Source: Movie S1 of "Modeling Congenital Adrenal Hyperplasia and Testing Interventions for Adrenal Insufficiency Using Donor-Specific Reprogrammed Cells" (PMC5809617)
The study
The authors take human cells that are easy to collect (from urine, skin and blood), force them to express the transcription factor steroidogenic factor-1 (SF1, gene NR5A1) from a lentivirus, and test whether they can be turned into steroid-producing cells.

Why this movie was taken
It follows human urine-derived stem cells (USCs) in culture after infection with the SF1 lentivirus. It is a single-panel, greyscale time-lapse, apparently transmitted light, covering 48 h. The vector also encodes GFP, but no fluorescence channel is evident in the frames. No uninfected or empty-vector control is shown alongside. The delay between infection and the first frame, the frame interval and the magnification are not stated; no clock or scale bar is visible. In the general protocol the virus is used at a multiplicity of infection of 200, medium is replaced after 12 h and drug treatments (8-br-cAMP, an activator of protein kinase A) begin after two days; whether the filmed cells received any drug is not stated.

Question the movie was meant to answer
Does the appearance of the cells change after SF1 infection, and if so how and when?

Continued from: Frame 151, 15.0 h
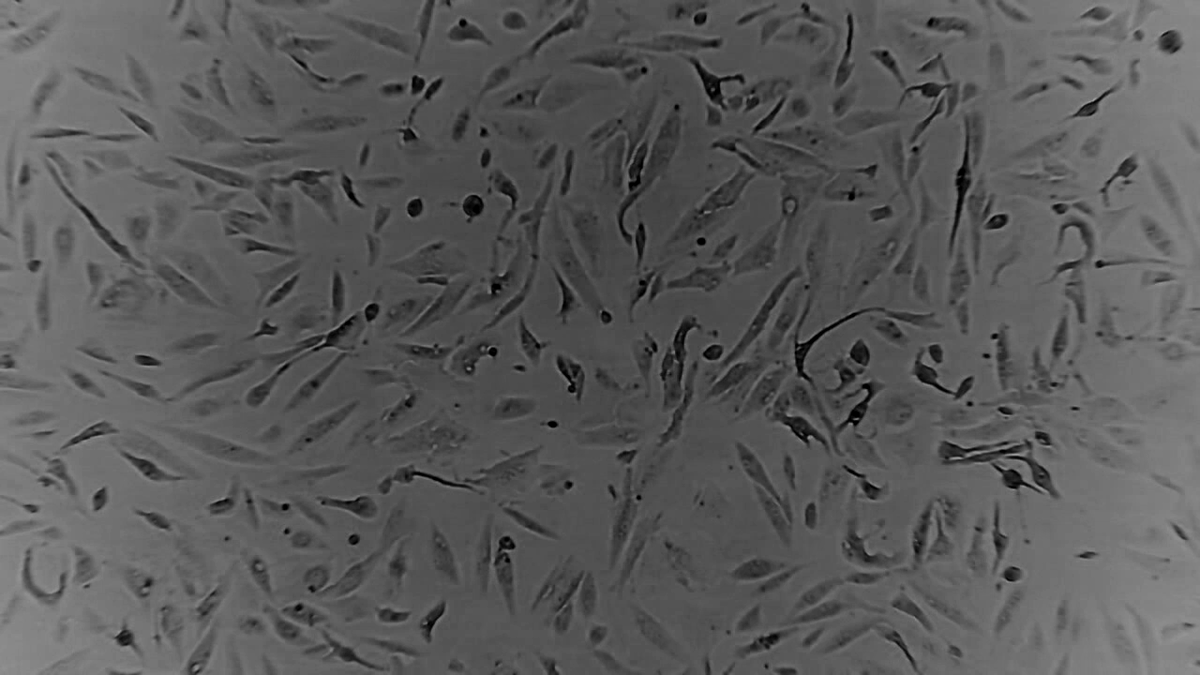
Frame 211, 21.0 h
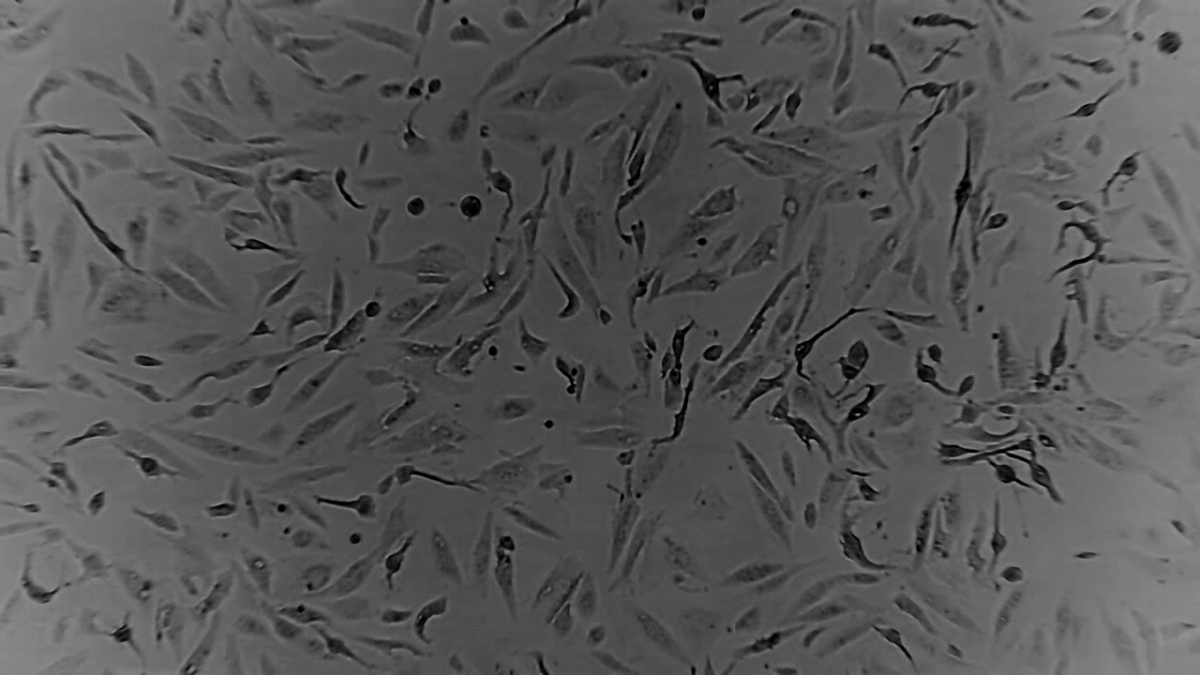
Contraction now reaches cells in several separate parts of the culture, and for the first time the densely contracted area of the whole field clearly rises, having been nearly flat until about 15–18 h. Near the right edge, the long-stable arched cell holds its smooth curve until about 18 h, then thins, darkens and kinks from about 19.5 h, probably as actomyosin overcomes some of its remaining anchors. Near the centre, the pale lower part of a long cell or overlapping pair narrows into a dark strand by about 18 h. The lower-left crescent keeps its loop, but its arms thin to threads while the mass gathers at its base, so its end anchors still hold. A club-shaped cell farther right sharpens into a round head with a thin tail.

Above the dark strands, a thin cell opens a concave edge by 20–21 h, an early sign of the same process.

The large round cell left of centre and its smaller neighbour remain undivided after at least 6 h, weakening mitosis for the neighbour too. Most cells remain spindle-shaped. The slow spread over hours fits accumulating SF1, but equally delayed viral stress.

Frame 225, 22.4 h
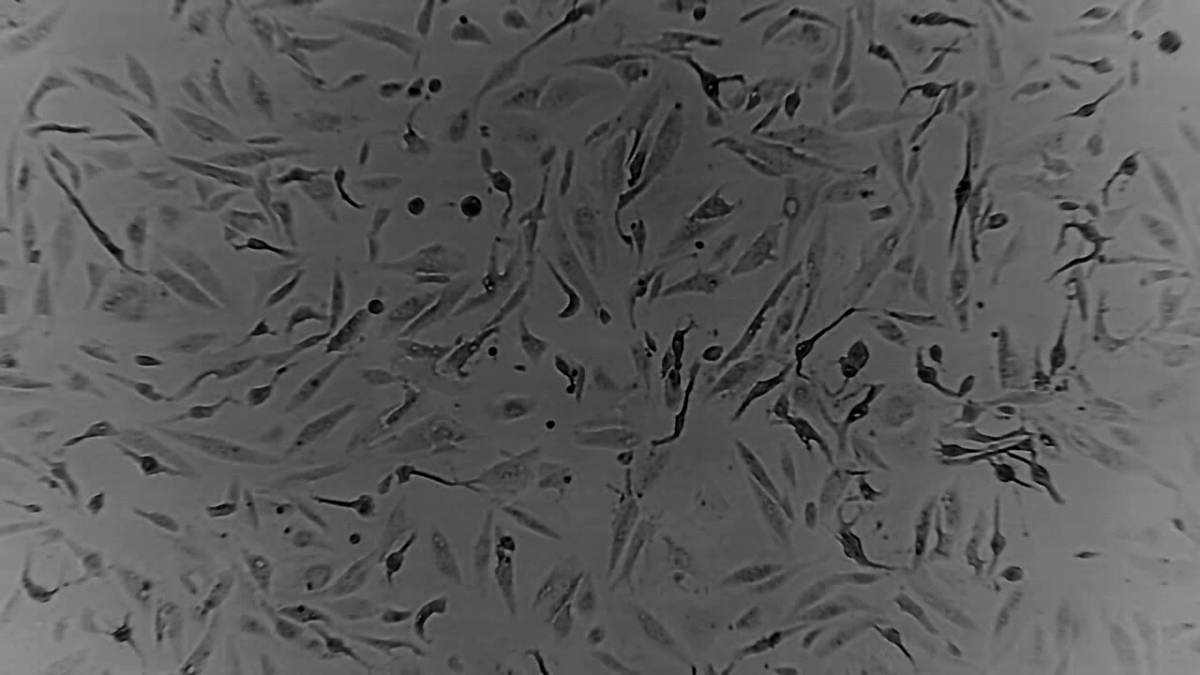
Over these roughly 1.4 h contraction goes on slowly and locally, at about the same pace as before, and is not accelerating into a population-wide collapse. The spindle-shaped majority, the club-shaped cells with long tails and the kinked arched cell near the right edge largely keep their outlines, implying that their remaining anchors still resist actomyosin tension.

The clearest change is in a broad, pale cell in the upper centre, which gradually gathers into a darker, angular wedge with concave sides. Spread cells are therefore still being recruited one at a time, probably as some adhesions release and the cortex pulls in the freed membrane. Its neighbours do not follow, which argues against a contraction signal spreading from cell to cell.

The two round cells left of centre remain undivided and in place, further weakening mitosis. Uneven SF1 expression could explain such asynchronous responses, but so could varying viral stress or adhesion strength.

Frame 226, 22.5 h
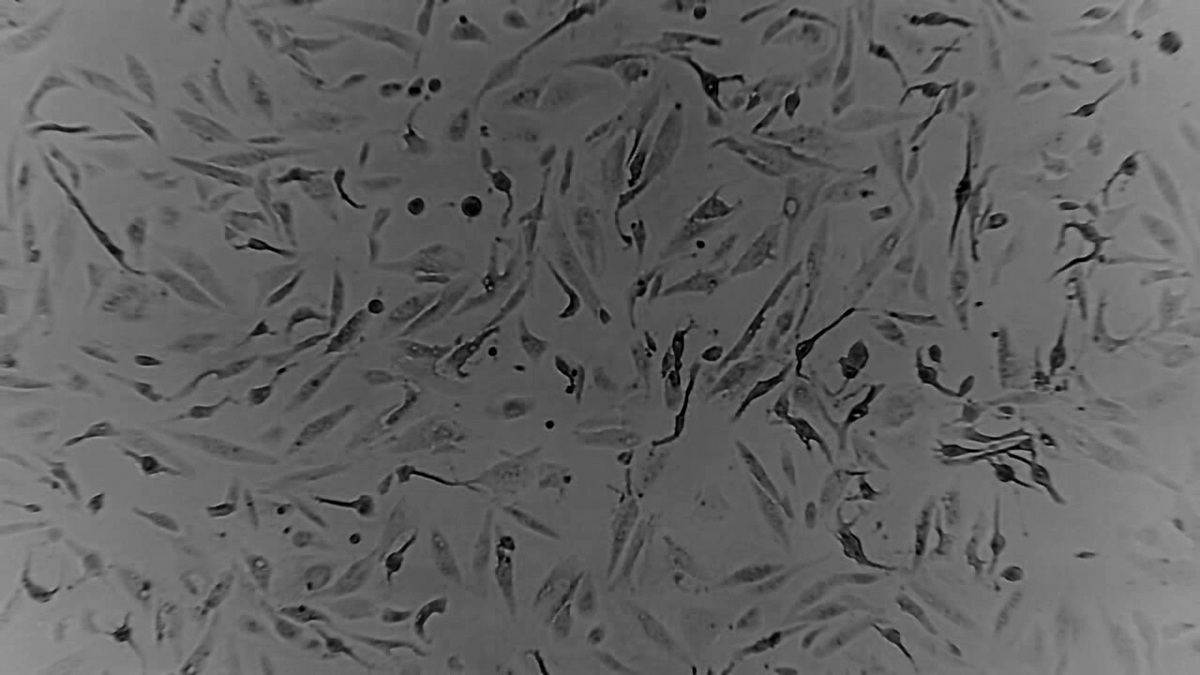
The culture does not visibly change between these two successive images. They are one real step of about 18 min apart, since each image is repeated for about three frames. The spindle-shaped majority, the club-shaped cells with tails and the newly angular wedge in the upper centre all keep their outlines and anchor points. One step is too short to show whether the wedge's remaining adhesions will hold against actomyosin tension. The whole field brightens evenly, which is an illumination change rather than cells thinning or respreading.

The two round cells left of centre show no furrow, and the larger still has its fine lateral thread, consistent with a tethered cell. That one has now been round for at least 13.5 h and its neighbour for nearly 8 h, which favours arrest or stress-induced contraction over ordinary mitosis.

So short an interval says nothing about SF1, whose transcriptional effects on shape would be expected to take hours.

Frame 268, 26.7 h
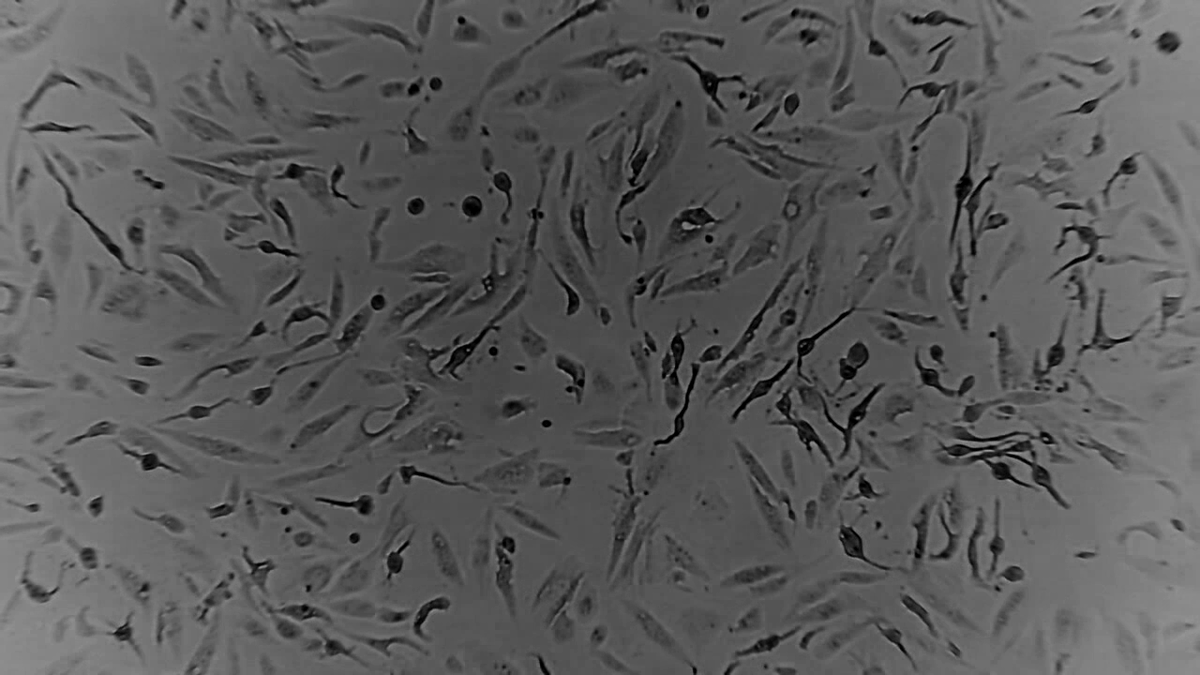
Contraction continues at several separate sites, again through local loss of adhesion rather than a wave passing between neighbours, and the densely contracted area of the culture keeps climbing. The broad upper-centre cell gathers from its angular wedge into a small, dense body with thin spikes, probably retraction fibres still tied to the dish. The wedge was therefore a stage in contraction, not a stable new shape. Near the right edge, a faint, thin arc condenses into a dark, branched form.

Left of centre, a short, curved cell develops a thin loop by about 24.6 h and keeps it through 26.7 h. Its rim is probably under tension between anchors after the sheet inside drew back, although a bending process could look similar. Nearby, a flat oval cell slowly becomes smaller and denser.

The two round cells left of centre remain undivided, now after at least 12 h. The recruitment of more cells on the second day fits accumulating SF1, but delayed viral stress remains equally possible, and many cells are still spindle-shaped.

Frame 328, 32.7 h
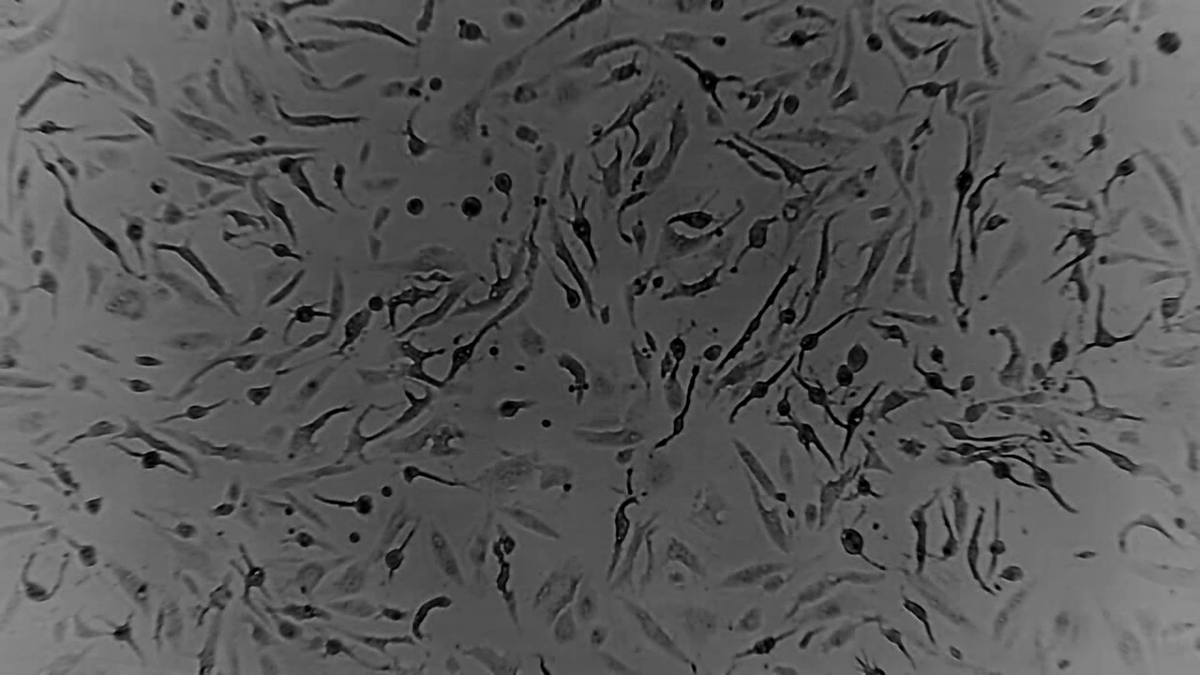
Contraction is now reaching many more of the spread cells, so narrow, branched and club-shaped forms make up a growing share of the culture. In the upper right, a broad cell gathers into a compact body with a thin tail by about 30.7 h. Two pale neighbours later thin into dark strands with pointed arms, and a columnar cell hollows into a crescent. Left of centre, a group of flat, oval cells condenses into dark branches, and the nearby thin loop gives way to a broader, forked form, so its tethered arrangement was temporary.

These changes are gradual and asynchronous, which fits actomyosin drawing in membrane as individual adhesions fail. The two round cells left of centre remain undivided after about 24 h and 18 h, making ordinary mitosis very unlikely.

Wider recruitment without obvious mass detachment is compatible with accumulating SF1 reshaping the cytoskeleton, but delayed viral stress could do the same. Retraction alone does not show an epithelial or steroidogenic identity, and many cells are still flat spindles.

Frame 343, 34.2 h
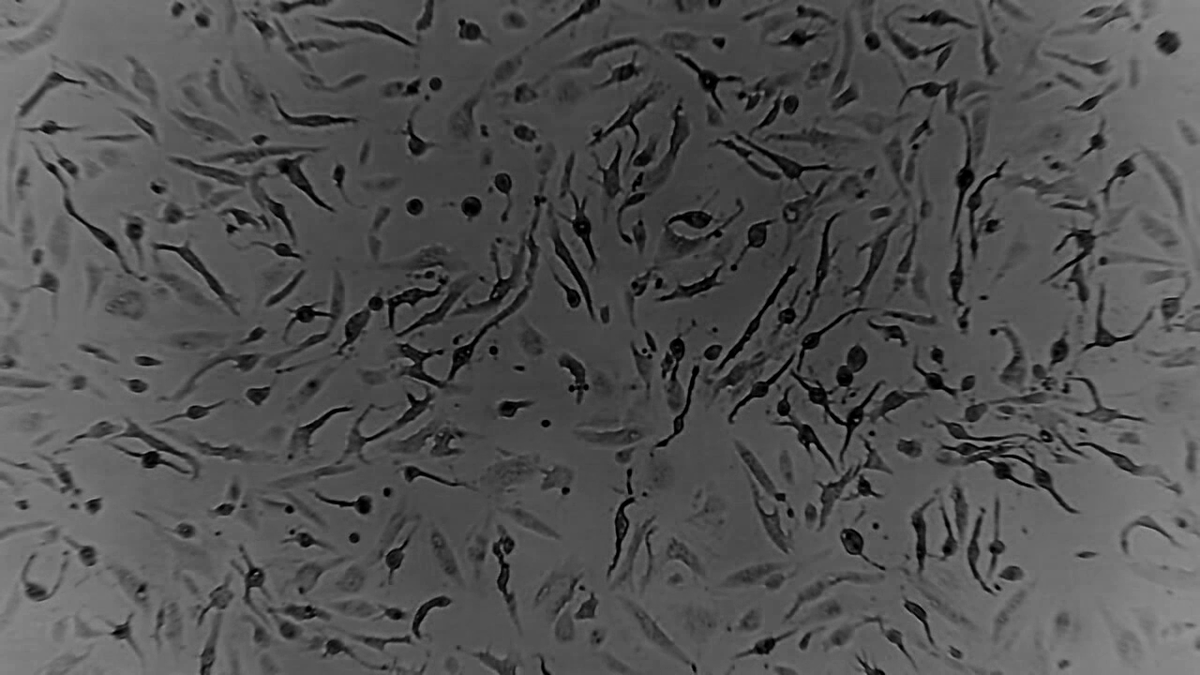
Contraction continues cell by cell while most of the culture holds its shape, so the wider recruitment seen by 32.7 h has not become a sudden collapse. In the upper right, a small tapered cell beside the long dark strand keeps its pointed ends until 33.9 h, then is a compact, ragged and lobed body by 34.2 h. Such a quick change after a long hold, within one image step, suggests that anchors gave way and the tensed cortex recoiled, or that a dying cell shrank abruptly; the lobed outline makes death a serious possibility. Many earlier retractions took hours. Near the bottom centre, part of a pale, spread group likewise becomes a dark wedge in the last step.

Right of centre, a ragged, spiky cell smooths into a more compact form, probably by withdrawing its remaining processes. Below it, a broad spindle gains a concave side, an early stage of retraction.

The two round cells left of centre remain undivided and in place. These scattered changes still cannot separate SF1-driven remodelling from viral stress, and no shared epithelial form has appeared.

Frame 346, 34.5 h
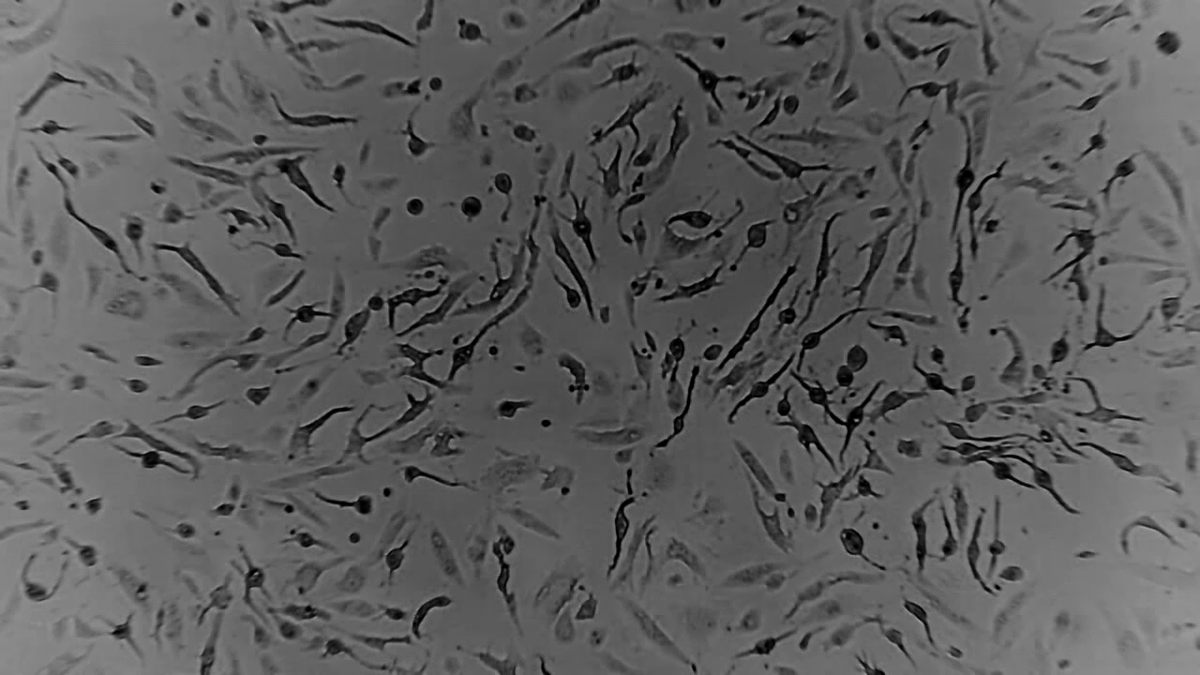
From one image to the next, about 18 min apart, most cells keep their shape, and none clearly respreads, divides or detaches. Left of centre, the star-shaped cell keeps its radiating arms, the club-shaped cells keep their tails, and the dark branched group keeps its concave edges. Enough anchors therefore remain even in strongly retracted cells to resist actomyosin tension.

The tapered cell in the upper right that shortened abruptly by 34.2 h does not spring back. It tightens a little further into a small, dense, two-lobed body and loses its ragged fringe, more like a cell shrinking as it dies than one merely recoiling to a new balance, although shape alone cannot prove death. The new wedge near the bottom centre stays compact. The two round cells left of centre remain single, without a furrow.

The field also brightens evenly, which is illumination rather than spreading. This single step says nothing new about SF1 versus viral stress.

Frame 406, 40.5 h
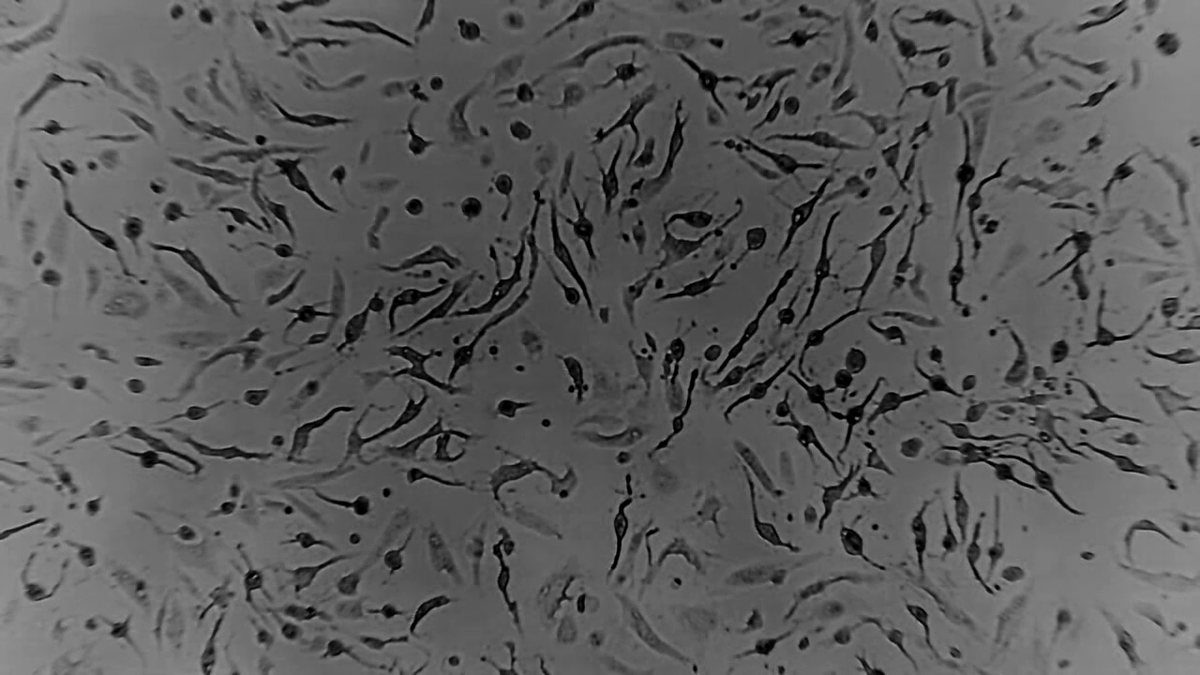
Contraction keeps advancing one cell at a time, and several cells seen earlier at intermediate stages have now moved further along. The broad spindle right of centre that had gained a concave side gathers, mostly after about 37.5 h, into a dense body with a thin tail. A flat cell near the lower centre draws into an arch with a dark rim, probably as its membrane recedes between surviving anchors.

Tails are not always the end point. Right of centre, a club-shaped cell largely withdraws its tail and becomes a smooth oval, and at far left two irregular or tailed cells become round. The outcome varies, however: a pale, ragged cell near that oval condenses by 37.5 h into an elongated spindle around a bright inclusion, perhaps a vacuole or lipid.

The two long-rounded cells left of centre remain undivided. Progressive compaction without obvious mass detachment still fits SF1-driven remodelling or delayed viral stress, and no cohesive epithelial sheet has formed.

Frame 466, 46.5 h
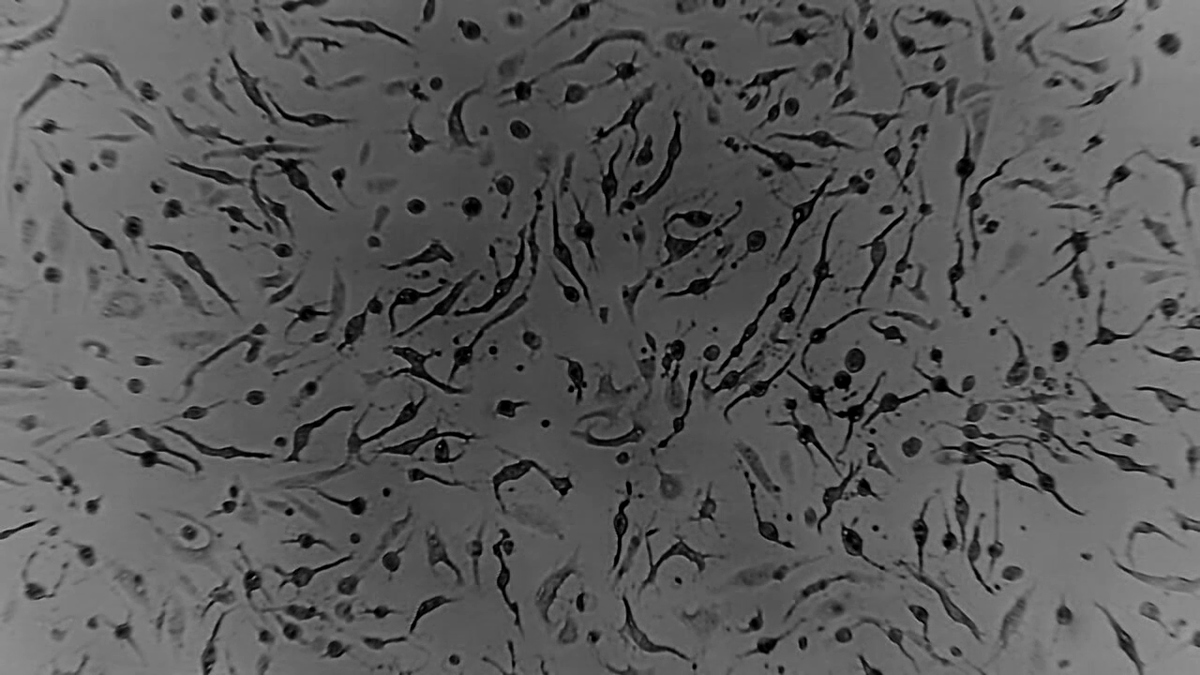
Contraction is still recruiting the remaining spread cells, so the culture keeps shifting from flat spindles to narrow, curved or compact forms. At upper left, a pale, broad cell gathers into a dark, tapered spindle. Near the bottom centre, a flat spindle draws into a crescent, and a ragged pale cell nearby becomes a small body with short spikes. At lower right a pale, curved cell narrows into a dark strand. In each, membrane is probably being pulled in between surviving anchors.

Not every change is gradual. At upper left, a pale flat cell turns into a small, dense, lobed body within one image step at about 46.2 h, a collapse that looks more like dying than reshaping. Right of the lower centre, the thin tail of a dense cell breaks up into a row of beads, which can mean a process is degenerating.

Other strongly retracted cells change little. To the right, the bundled, club-shaped cells keep their tails for the full 6 h, and the arch near the lower centre persists, so retraction can reach a lasting form.

The two long-rounded cells left of centre remain undivided. The sustained compaction fits accumulating SF1, but without a control it fits viral toxicity too, and no epithelial sheet has formed.

